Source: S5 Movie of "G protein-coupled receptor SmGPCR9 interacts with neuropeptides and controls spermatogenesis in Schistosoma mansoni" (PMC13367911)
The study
The authors keep adult worm couples (male and female paired) of the parasitic flatworm S. mansoni, obtained from hamsters, in culture medium at 37°C. They use RNA interference, adding double-stranded RNA (dsRNA) to the medium, against a receptor gene (Smgpcr9) or one of two neuropeptide genes (Smnpp26, Smnpp41), and follow motility, attachment to the dish, pairing and egg production for 15 days.

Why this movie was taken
It is one of a set of five short clips, one per treatment, filmed on day 6. This one is the untreated control: couples cultured without any dsRNA. The other control, in a separate clip, received an irrelevant dsRNA (ampR, a bacterial gene). The view is a single grey-scale panel, bright-field microscopy, with no fluorescent marker. Couples lay eggs into the medium during culture. No clock or scale bar is visible in the frames supplied, and the frame interval and scale are not stated.

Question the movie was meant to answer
What do the body shape and movement of untreated couples look like on day 6 of culture, for comparison with the dsRNA-treated groups?

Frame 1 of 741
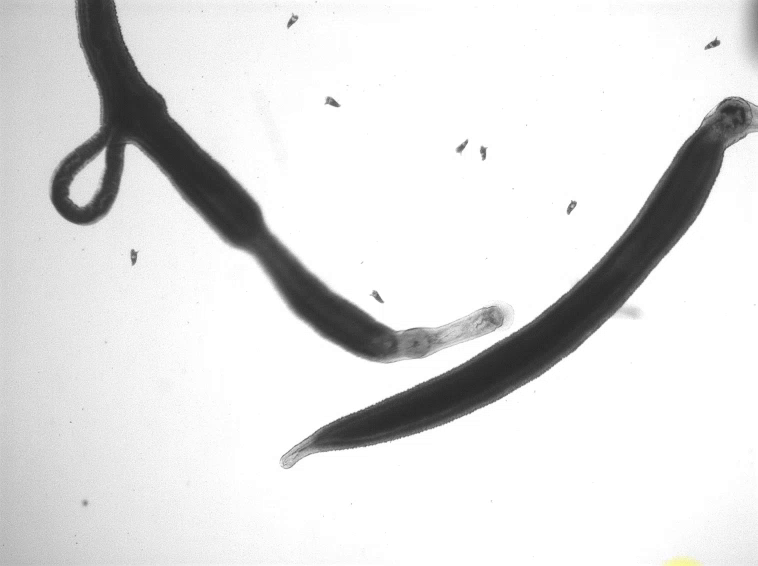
These are adult *Schistosoma mansoni* couples. The muscular male folds his flanks into a ventral groove, the gynecophoral canal, which holds the slender female; pairing sustains her sexual maturity and egg production. Beneath the tegument, circular, longitudinal and dorsoventral muscles shorten, lengthen and bend the body, while the oral and ventral suckers grip surfaces. Flatworm nerves are known to control such muscle partly through neuropeptides acting on G protein-coupled receptors. The study asks whether silencing Smgpcr9, Smnpp26 or Smnpp41 disturbs movement, attachment, pairing or egg laying; this untreated clip supplies the baseline.

On day 6, at least one couple is clearly still paired: a thin loop, almost certainly the female, bulges from the side of the upper male while the rest of her is probably held in his canal. His translucent forebody is extended, with the oral sucker at its tip, and his trunk alternates between wide and narrow stretches, suggesting uneven muscle contraction. The lower male is long and gently curved, his margin roughened by tubercles; lengthwise lines inside him may mark a canal containing a female. About eight eggs lie free, some showing the lateral spine typical of this species, so females have laid during culture. Movement and attachment cannot be judged from one frame.

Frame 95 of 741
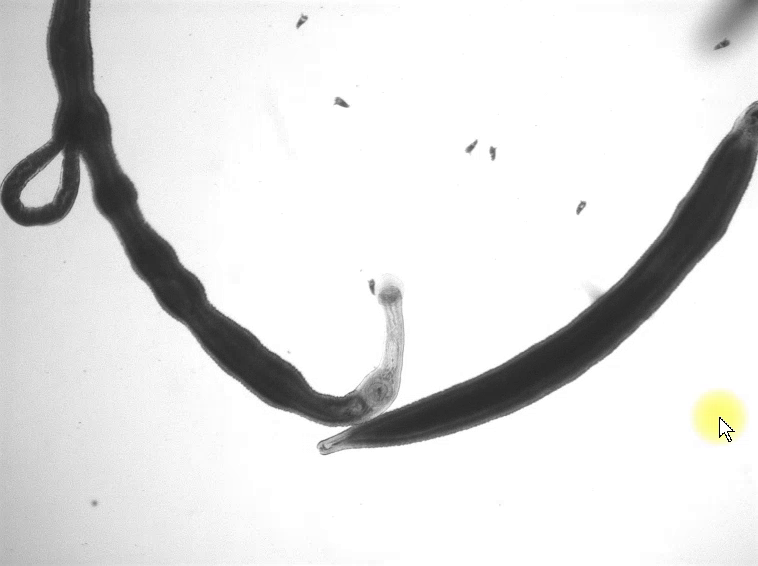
The upper male runs a contraction wave toward his head, pulls in his forebody, and begins a second wave. First the front edge of his trunk swelling advances about ten egg lengths, nearly to the ventral sucker, leaving the trunk almost even in width. Longitudinal fibres probably shorten segments in turn as circular fibres ahead relax, as in peristalsis. His oral sucker holds its place early on while the ventral sucker draws back; it then recoils by about three egg lengths, with the wave front still far behind, and the forebody becomes a short, thick stub.

The forebody next curls away from the neighbouring worm and lengthens into a thin stalk, while most of the trunk narrows. A fresh widening, trailed by several smaller bulges, then spreads headward. Late on, his oral sucker again stays near one spot as the ventral sucker region draws away, so it may be gripping the dish; an egg beside it has been nudged, and his trunk has swept over the egg that lay free at his flank. The female's loop moves with him, so the pair stays joined. The lower worm mostly holds its shape, so activity differs between neighbours even without dsRNA.

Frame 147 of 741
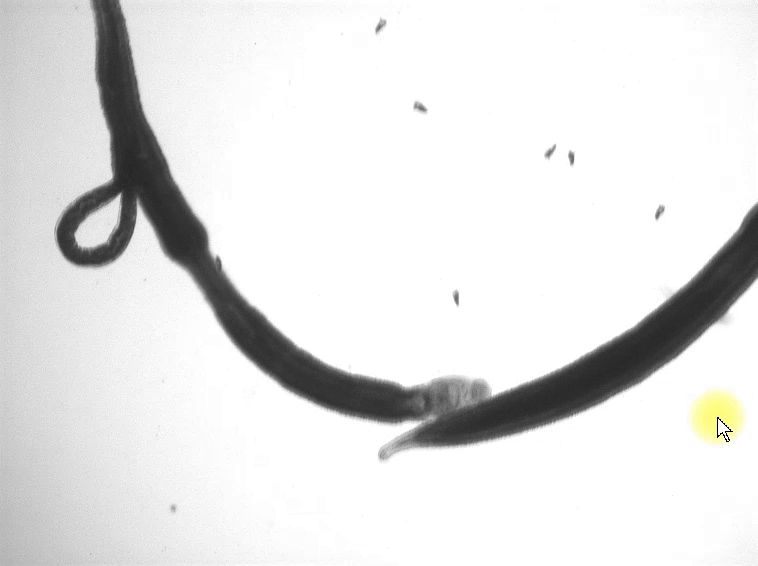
The upper male completes his second headward wave and pulls his forebody in, probably by firing its longitudinal muscles while the circular ones relax. His oral sucker stays beside the egg at first, then leaves it and recoils by about four egg lengths, turning the thin stalk into a short, thick knob. The front of the trunk widening is still several egg lengths behind when the sucker leaves, and reaches the ventral sucker region as the recoil ends. This release fits the earlier idea of a sucker grip, though simple stretch would look similar. He holds the knob contracted and finally swings it down along the neighbouring worm.

The bulges trailing that wave then smooth out, and one swelling gathers ahead of the female's loop with a narrow stretch in front, so the contraction pattern is being reset. The loop advances headward with him without changing much, so pairing holds. The egg now showing at his flank lies where one lay free at the start, so he has uncovered it; it was not laid now. Measured against the eggs, the lower worm slides only slightly.

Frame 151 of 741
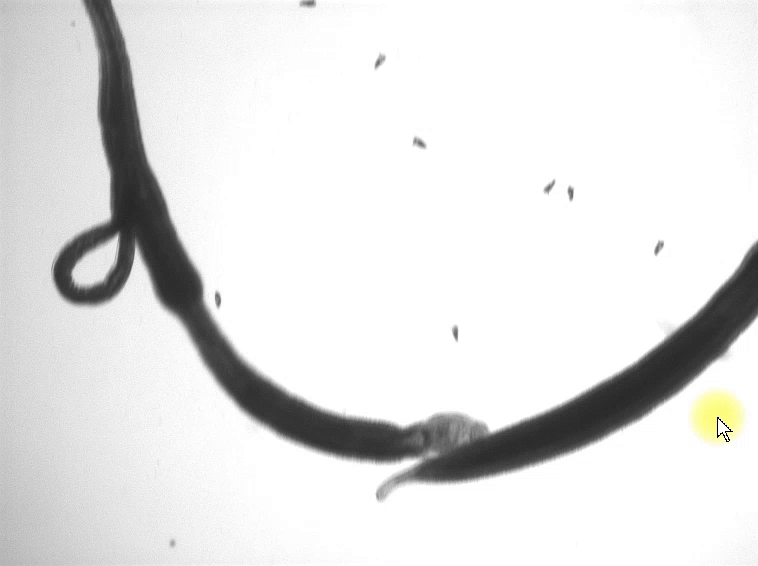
The male pushes his new trunk swelling a short way toward his head while the rest of him stays largely put. Once the view's drift is removed using the eggs, the front of the swelling advances by roughly one egg length. It moves farther than either the base of the female's loop or his contracted forebody, so the change is local and not a slide of the whole worm. The trunk ahead stays narrow. After two headward waves, this is probably the start of a third, with longitudinal fibres thickening one segment while circular fibres hold the next one thin, though one small step does not by itself establish a travelling wave.

His flank also pulls away from the egg he uncovered, which keeps its place among the other eggs. The female's loop barely changes, so the pair remains joined, and the lower worm is again nearly still. Slightly softer focus probably explains the loss of internal detail in his trunk.

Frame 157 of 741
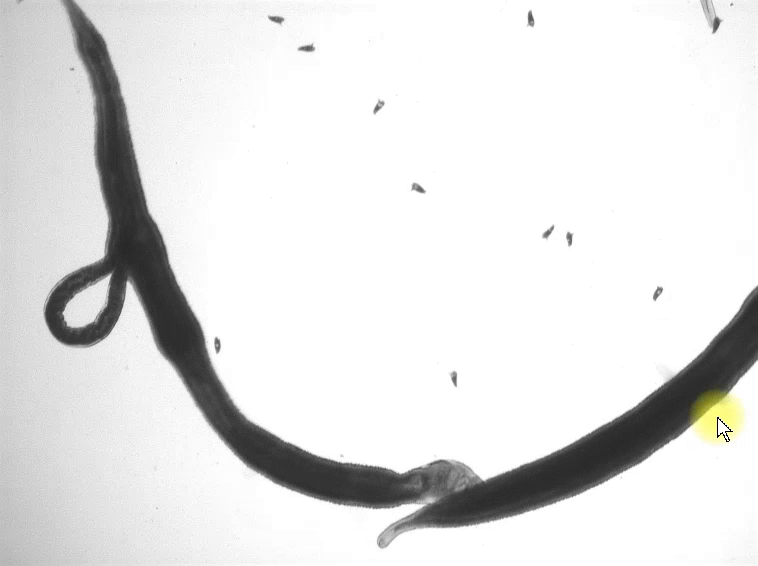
The male's contraction is spreading out: the swelling ahead of the female's loop loses its abrupt front edge and tapers more gradually into the trunk. Relative to the eggs, this taper reaches headward by about an egg length or slightly less, while the loop's base stays put. That fits another small headward step, perhaps as circular fibres ahead relax, but it could also be the swelling slackening. Some of the softer shoulder may come from refocusing.

The pair remains joined. The female's loop leans slightly away from his body, so her free part can shift without withdrawing from his canal. It shows a pale outer wall around a granular dark core, probably gut pigment and vitelline tissue, which cannot be separated here. His forebody stays contracted and draws back slightly.

The lower worm is nearly still, and its finely roughened margin supports the tubercles noted earlier. The additional eggs came into view as the field moved, so they are not evidence of new laying.

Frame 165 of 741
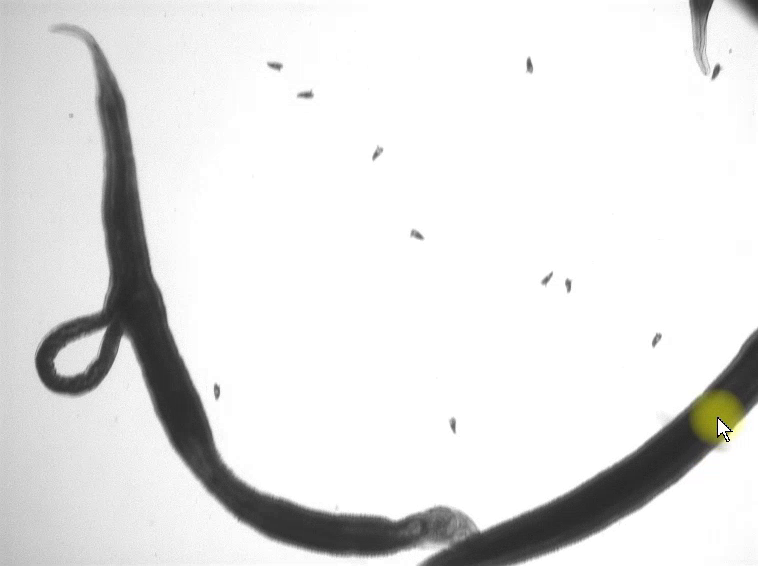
The male now carries his contraction clearly headward. Measured against the eggs, the front of the trunk swelling passes the egg at his flank and advances by about three to four egg lengths, while his forebody stays contracted in place. The swelling reaches into the previously narrow stretch and spreads into a longer, less abrupt thickening. The steady advance strengthens the case for a headward peristaltic wave and weakens the alternative of simple slackening. Longitudinal fibres probably shorten successive segments as circular fibres ahead relax, although a dark mass inside, such as gut contents or the bunched female, may also be moving.

His tapering hind end, brought into view by the drifting field, shifts by roughly one to two egg lengths, so the wave may be drawing the rear forward. The base of the female's loop advances only slightly and her free part leans outward, with pairing intact. The lower worm remains almost still. Another worm's tapered tip appears mainly because the field moved.

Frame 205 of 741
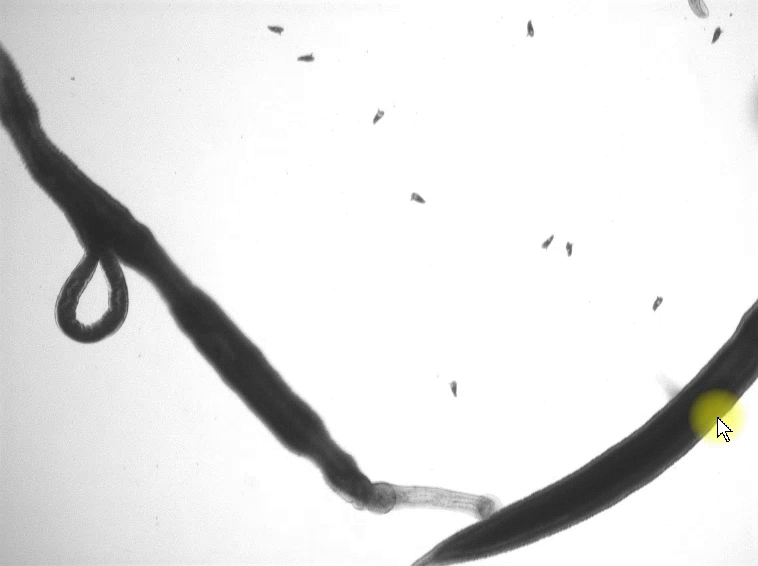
The male carries his third contraction wave well headward along his trunk and snaps from a curve into a nearly straight rod. The front of the swelling first creeps forward, then advances to about five egg lengths behind the ventral sucker, with a narrow neck still ahead of it, while a fresh constriction opens between the swelling and the female's loop. This makes peristalsis much more convincing than slackening, although movement of internal contents may contribute. New bulges behind the loop suggest another round of contraction.

As he straightens, his hind body swings outward and the loop's base shifts tailward by one to two egg lengths. His oral sucker stays fixed beside the neighbour while the ventral sucker draws back, stretching the translucent forebody into a stalk. This strongly suggests the oral sucker is holding on, to either the dish or the neighbour. His trunk sweeps over the egg at his flank, showing how eggs can be hidden and uncovered.

The female's loop swings and narrows but the pair stays joined. The lower worm remains nearly still, while the third worm withdraws its tip by about an egg length.

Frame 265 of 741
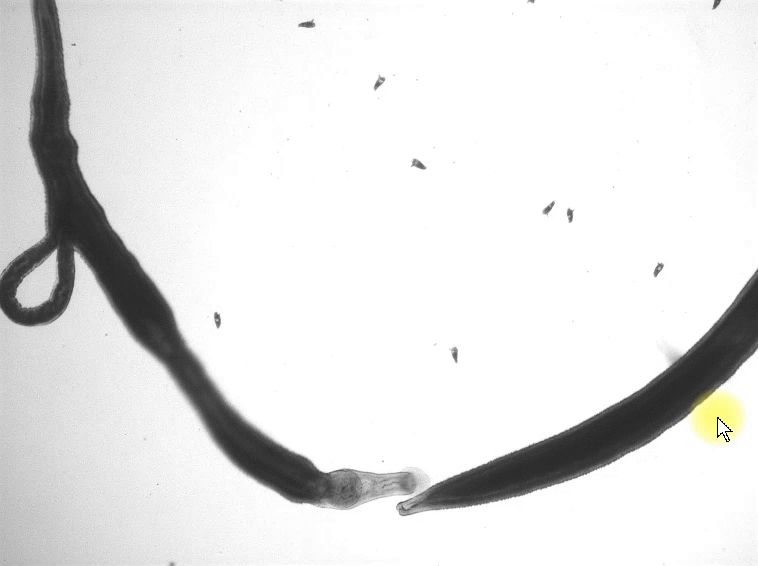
The male lets go with his oral sucker, finishes his third headward wave and starts a fourth. At first, quickly, the sucker leaves the neighbour's flank, the forebody recoils into a thick stub, and his straight trunk bends again, uncovering the same egg he had swept over. The old swelling then reaches the ventral sucker, after the sucker has already let go. The new bulge just ahead of the female's loop next advances more slowly, by five to six egg lengths relative to the eggs, while the loop's base barely follows. The constriction in front of it moves headward and lengthens, and a pale axial streak appears there for a while, perhaps because dark internal contents were squeezed aside. This repeat strengthens the case for peristalsis.

Meanwhile the forebody stretches into a stalk as the ventral sucker draws back from a nearly stationary oral sucker, then shortens once the oral sucker pulls away, though the new wave is still far back. The neighbour's tip drifts about one egg length toward him during that hold, so he probably gripped the dish rather than the neighbour. The pair stays joined throughout.

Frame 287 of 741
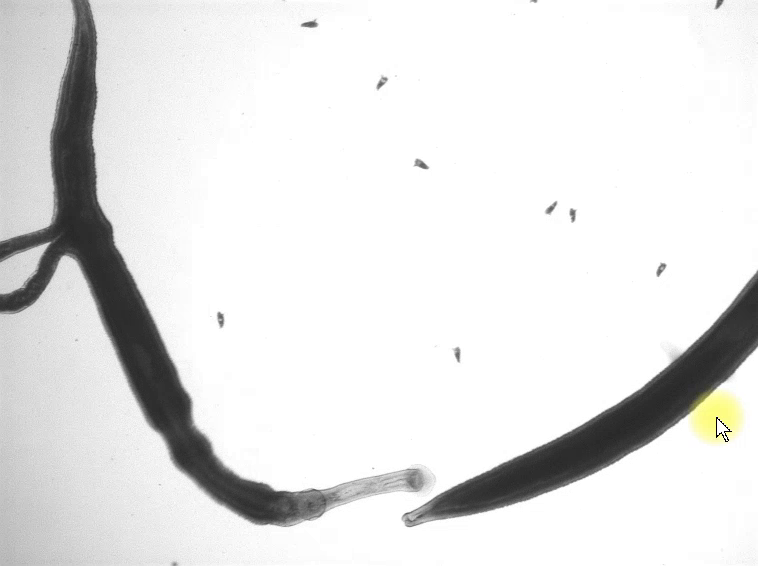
The male carries his fourth contraction wave farther headward while stretching his forebody. The front of his trunk swelling advances steadily by roughly four to five egg lengths relative to the eggs, while the base of the female's loop barely shifts. Behind that base, another thickening also moves headward and the hind trunk broadens, which suggests the next wave is bringing his rear forward. Late on, a ring-like constriction forms at the swelling's front with a small new bulge ahead of it, perhaps where circular fibres squeeze one short segment.

His oral sucker stays nearly fixed among the eggs as his ventral sucker draws back by about two egg lengths, pulling the translucent forebody into a stalk. The neighbour's tip moves slightly away meanwhile, which again favours a grip on the dish, although the contact itself cannot be seen.

The female's loop swings outward and its limbs spread, partly leaving view, but both still enter the male's body, so pairing holds. The lower worm otherwise stays nearly still.

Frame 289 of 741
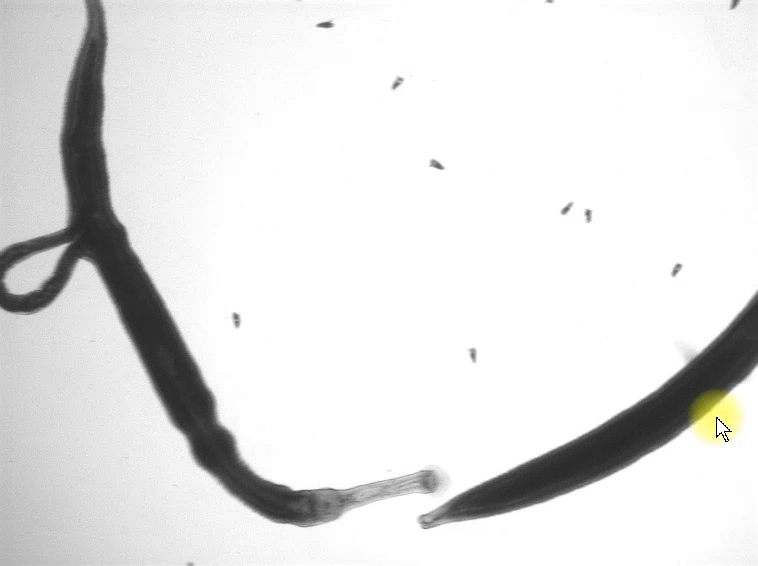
The male mainly bends his trunk this time, without carrying the contraction wave any farther. Relative to the eggs, the ring-like constriction and the small bulge ahead of it swing sideways toward the nearby egg by about half an egg length, with little net headward progress. The notch and bulge also look a little more sharply defined. Slightly uneven shortening of longitudinal fibres on the two flanks could produce the swing while circular fibres hold the constriction, although a passive shift of the trunk between steadier ends would look similar.

His oral sucker and stretched forebody stay almost fixed among the eggs, consistent with the dish grip proposed earlier. The neighbour also keeps its position. The female's loop shows its closed bend again mainly because the field drifted; both limbs still enter the male, so the pair remains joined.

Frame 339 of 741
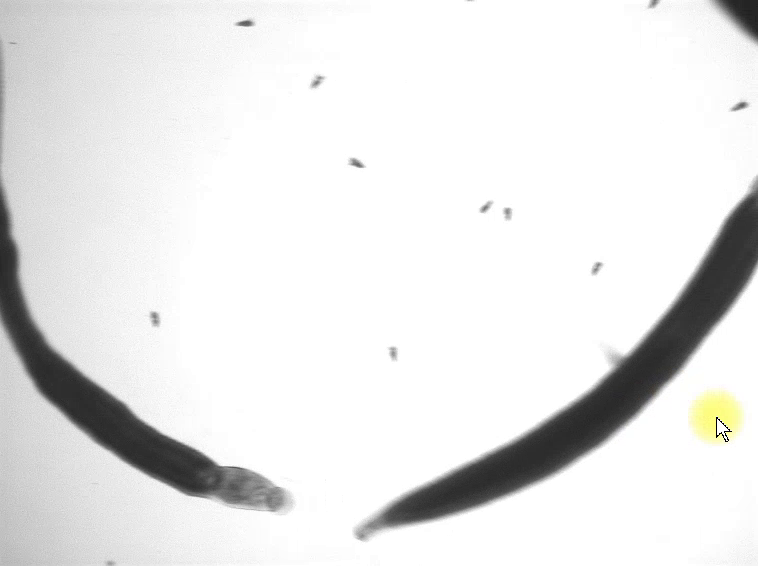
The male finishes his fourth headward contraction wave, then lets go with his oral sucker. First the ring-like constriction disappears and the swelling's front advances quickly, by about six egg lengths relative to the eggs, to just behind the ventral sucker. Next its rear edge moves headward, leaving a lengthening narrow neck ahead of the female's loop, where circular fibres are probably squeezing. Both edges moving the same way makes this a travelling wave, again favouring peristalsis over simple slackening.

The oral sucker holds its place among the eggs while the wave arrives and the ventral sucker draws back slightly. It then recoils quickly by nearly five egg lengths, and the thin forebody becomes a thick stub. In the earlier waves the sucker let go before the front arrived, so trunk wave and sucker release are only loosely timed. The ventral sucker gains no ground. Since the start, the body from loop to ventral sucker has shifted about eleven egg lengths backward and sideways, so headward waves have gone with retreat, not forward crawling.

The loop's base follows headward by an egg length or two, still joined until drift carries it out of view. The neighbour's tip withdraws about one egg length.

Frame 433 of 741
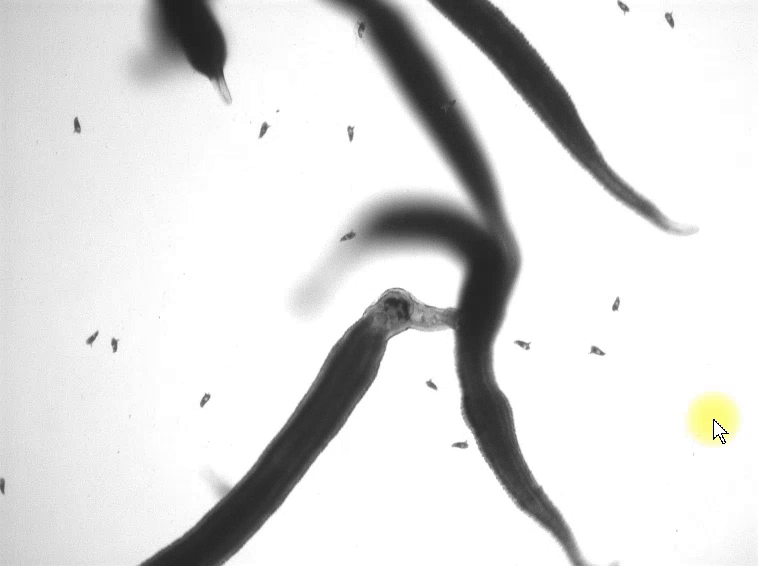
The control worms also explore with their front ends, which they steer separately from the trunk. The field has moved off the male followed so far. The neighbour whose tip lay near him now shows its translucent forebody at the opposite end, so that tip was probably its hind end. This forebody stays straight for most of the interval, then swings sideways by two to three egg lengths and stretches into a stalk until its tip meets or overlaps another worm's flank, while its trunk advances only about one egg length. Uneven longitudinal shortening probably aims the forebody and circular contraction thins it; sucker attachment to the other worm is possible but not shown.

That other worm lifts one end out of focus, curls it into a hook and reopens it, while its opposite tail flexes and bulges form and shift along the body. Its trunk finally kinks toward the contact. No female is clearly visible here, so pairing cannot be judged. Other worms entered mainly because the field moved.

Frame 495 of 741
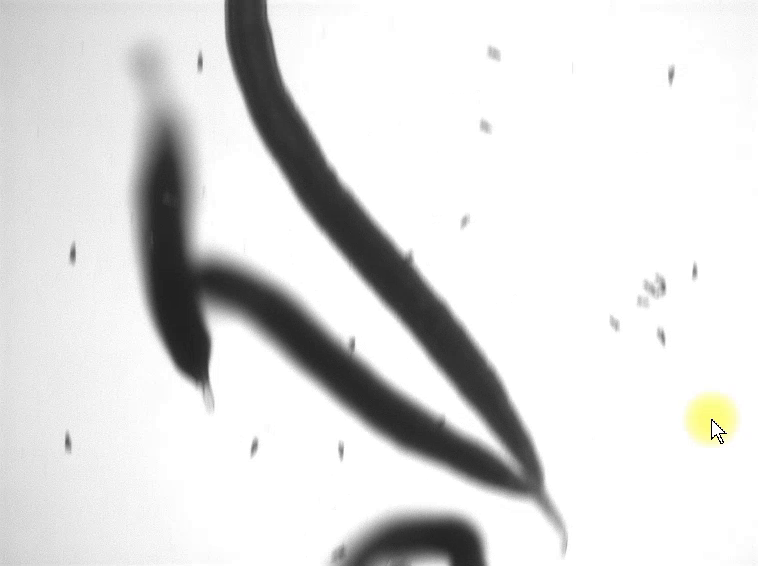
The exploring worm sweeps its forebody around a nearly stationary base, probably the ventral sucker region. It first reaches across the hooked worm until its tip emerges on the far side, then draws back, swings away and points free. So sustained sucker attachment to that neighbour, left open earlier, is now unlikely; uneven longitudinal shortening could steer this search-like sweep.

The hooked worm briefly draws its raised front end up and tighter, then bends it over again into a broad arch. Its blurred pale tip shows that this end is held off the dish.

Above them, a long worm's tapered end separates from the hooked worm, which it had only overlapped, and swings aside. The tubercled worm beside it then swings across by several egg lengths, until their tapered ends overlap in a V. The worm lying across the long worm's other end keeps its thin, pale hind tip almost fixed among the eggs; no sucker shows there, so this is a quiet tail and not a grip. Beyond its flank a blurred pale end, probably the long worm's raised forebody, pokes out and then withdraws. No pairing is clearly visible, and the egg cluster entered as the field moved.

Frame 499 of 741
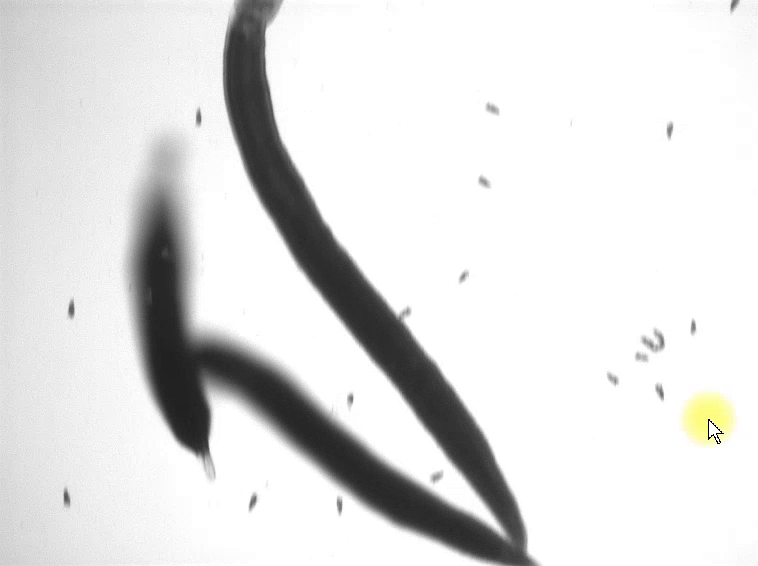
The worm lying across the long worm shortens and slides along its own axis. Its out-of-focus pale front end, probably raised off the dish, draws in by about two egg lengths and swings toward the tubercled worm, probably through longitudinal muscle contraction. Its opposite, thin pale hind tip moves a little under an egg length the other way, mostly at first, travelling with the adjoining trunk.

The long worm moves in the same direction by up to an egg length, either actively or carried by this neighbour, which touches or overlaps it. It uncovers two eggs that stay in place among the others, so they are not newly laid. The tubercled worm leans slightly toward it, and their tapered ends still overlap. The hooked worm and the thin tip beyond the V leave view mainly through field drift. Pairing cannot be judged.

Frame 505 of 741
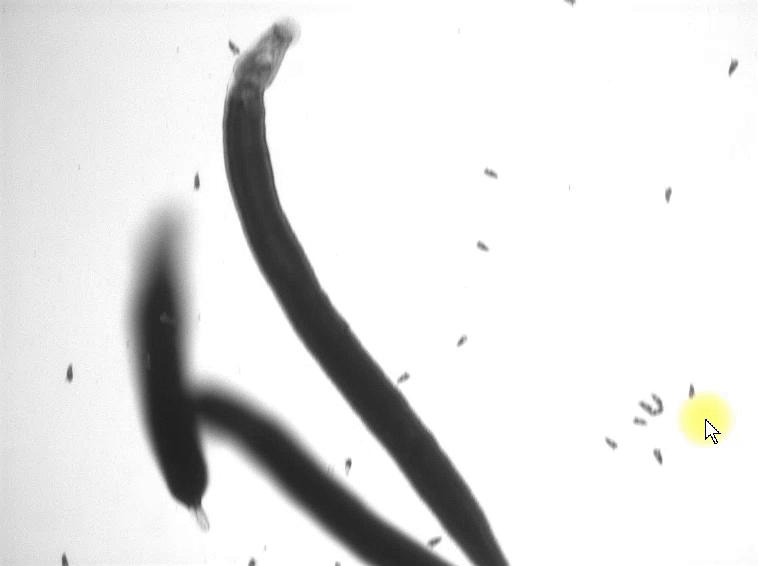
The worm lying across the long worm now contracts and draws its thin pale hind tip back. Relative to the eggs, this tip recoils by nearly an egg length and its adjoining trunk follows by roughly half that, while the raised, blurred front end barely moves. This reverses the tip's earlier outward shift; longitudinal fibres are probably shortening the hind end.

The long worm shifts by about an egg length toward the tubercled worm, closing on two eggs between them. It moves in the same general direction as the crossing worm's retracting end, so it may be carried along, although active bending is also possible. The tubercled worm mostly holds its shape, its flank easing just clear of an egg that stays put.

Field drift reveals the tubercled worm's translucent forebody, short and tilted with the oral sucker at its tip, so the end in the V is its hind end. Faint lengthwise lines in its trunk may mark canal folds, but no female is clear.

